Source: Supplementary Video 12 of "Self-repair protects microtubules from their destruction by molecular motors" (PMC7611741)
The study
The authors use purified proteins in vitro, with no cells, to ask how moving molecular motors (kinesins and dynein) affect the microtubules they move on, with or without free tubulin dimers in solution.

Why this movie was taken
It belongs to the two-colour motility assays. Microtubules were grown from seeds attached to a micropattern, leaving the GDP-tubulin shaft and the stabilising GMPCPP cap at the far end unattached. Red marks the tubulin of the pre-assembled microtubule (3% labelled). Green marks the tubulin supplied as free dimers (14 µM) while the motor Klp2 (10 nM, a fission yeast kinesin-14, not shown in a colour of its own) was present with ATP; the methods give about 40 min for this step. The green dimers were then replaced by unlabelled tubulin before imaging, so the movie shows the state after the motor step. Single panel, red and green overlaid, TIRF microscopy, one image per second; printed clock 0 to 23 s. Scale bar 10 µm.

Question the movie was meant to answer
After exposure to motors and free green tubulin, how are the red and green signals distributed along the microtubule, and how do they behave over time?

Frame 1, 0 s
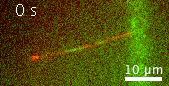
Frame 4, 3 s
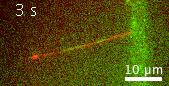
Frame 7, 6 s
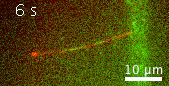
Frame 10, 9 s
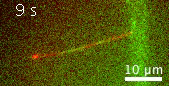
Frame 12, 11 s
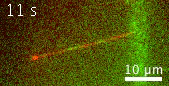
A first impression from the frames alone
Later-supplied tubulin occupies micrometres of shaft without a matching loss of original tubulin. Seen: the later label covers roughly 4–5 µm in every frame, well beyond optical blur. The original label continues through it with no gap, and at most a modest dip. Known: a segment regrown over its full cross-section would lack the original label. Inference: exchange was probably partial, involving some protofilaments and spreading far along the axis or merging from several sites. Tubulin added to the outside, or a short parallel microtubule, also fits. The background does not give the labelled fraction of the later tubulin, so a few highly labelled protofilaments could look as bright as a large replacement.

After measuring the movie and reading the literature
New tubulin replaces only part of microtubule wall
In one microtubule, two stretches that gained new tubulin kept most of their original label but did lose some, as expected if only part of the wall was exchanged; the authors already plot and explain this pattern.

Two tests limit this finding from the start. No calibrated dimer count can be made from this file, and the fall of the original label at the main stretch is not significant on its own. What follows concerns one microtubule and two sites.

Motors walking on a microtubule can dislodge tubulin, and free tubulin can fill the gap. The first reader saw 4–5 µm of later label with the original label running through it without a matching loss. The stretch is real: 4.1 µm at half-maximum in 24 of 24 frames, with a second of 2.3 µm. Original label also persists in 24 of 24 frames, three times or more above the background beyond the tip in mean.

But the original label does fall, at 2 of 2 sites: to 0.74–0.81 and 0.79–0.84 of the shaft baseline. Taken together, the two dips coincide with green better than 95% of shifted positions, and better than all others once a 10% colour leak is removed. Leak is undeniable: red and green noise correlate at 0.70, and red follows green within the stretch. The true loss is probably nearer a quarter to a third.

Could the wall have been replaced completely, with leak hiding the gap? I simulated this. Complete replacement left 8–36% of red for bleed up to 0.28 and at most 54% in the worst case, against 71% measured across the full width. The narrow core measure alone could be imitated by that worst case. The separate red panel of Fig. 5F, apparently this microtubule, is continuous.

Seen, then: coexistence with partial loss. Inferred, at about 80%: replacement of part of the wall's circumference. Untested: the cause at these sites, the number of protofilaments, and whether one repair spread or several merged. A closely apposed outer sheet is not excluded; green lies 0.05–0.07 µm to one side of red at both sites, near the registration limit. In Movie 11 red is continuous in 4 of 4 rows, but the three profiled rows disagree on a dip and the panels are misregistered.

None of this is new. The source paper says loss of the original colour accompanies gain only sometimes, blames sparse labelling, draws one- and three-protofilament replacement, and plots twelve line scans of both kinds. The nearest outside paper I opened calibrated similar stretches and found typically one to three protofilaments. That would remove 8–23% of red by arithmetic; my leak-corrected loss is somewhat larger, but too uncertain to call a disagreement.

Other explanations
Full-width replacement masked by colour mixing: about 5%. Simulated full replacement never reaches the real wide ratio of 0.71; the worst case (4-pixel chroma blocks, bleed 0.45) gives 0.54. That same worst case does match the narrow core ratio, 0.73 against 126/170 = 0.74, so core intensity alone could not exclude it. The clean speck (0.08) and pattern band (about 0.1) argue for weak bleed, and the separate red panel in Fig. 5F is continuous.

Added filament, or outer sheet: about 10%. Against: red dips at 2 of 2 sites; green is no broader (sigma 1.15 and 1.01 px; shaft red 1.35–1.45); lateral green-red offsets are 0.26 and 0.19 px, 0.05–0.07 µm. On the other hand the off-stretch green-red offset is only -0.05 to +0.07 px, so a uniform registration shift does not fully explain them, though that faint off-stretch green may itself be red bleed. A tightly apposed sheet is not excluded.

Dip is red speckle unrelated to green: about 5%. Main site alone does not reject it; two sites together do, on one microtubule.

Drift, bleaching, defocus: rejected as causes.

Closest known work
PMC7611741 (source; opened): same experiment, apparently this very microtubule, same partial-protofilament explanation; no calibrated count.
PMC13159159 (opened in passages), nearest outside paper: calibrates incorporation against elongated stretches assumed to have 13 protofilaments; typically 1–3 protofilaments; lattice signal often falls at the sites. Differs in using bent or kinesin-buckled microtubules. Published after the source.
PMC7280784 (opened in passages): partial or complete repair of taxol-lattice gaps, some over 1 µm, with or without CLASP.
PMC13229199, PMC13345139: only search-result openings seen.
Left as new: nothing beyond a measured red dip at two sites in this one movie.

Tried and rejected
Core-line red as the measure of loss: chroma mixing sharpens and lifts red under green (sigma 1.09 px against 1.35–1.45), and extreme mixing plus bleed can imitate it; wide integration used instead.
My first statement that red shows no excess over the green pattern band: withdrawn; interpolation between its two sides gives about 0.1 of the green excess.
One exact leak coefficient: rejected; estimates range from 0.08 to 0.33, and higher specks may be two-coloured.
Protofilament count from red loss: rejected (speckle, baseline, leak).
Cap as a 100% label standard: rejected; only 3–4 times the shaft and described differently in legend and methods.
Weak green along the whole shaft as exchange: not pursued, probably red bleed.
Movie 11 point-by-point ratios: rejected, panels displaced.

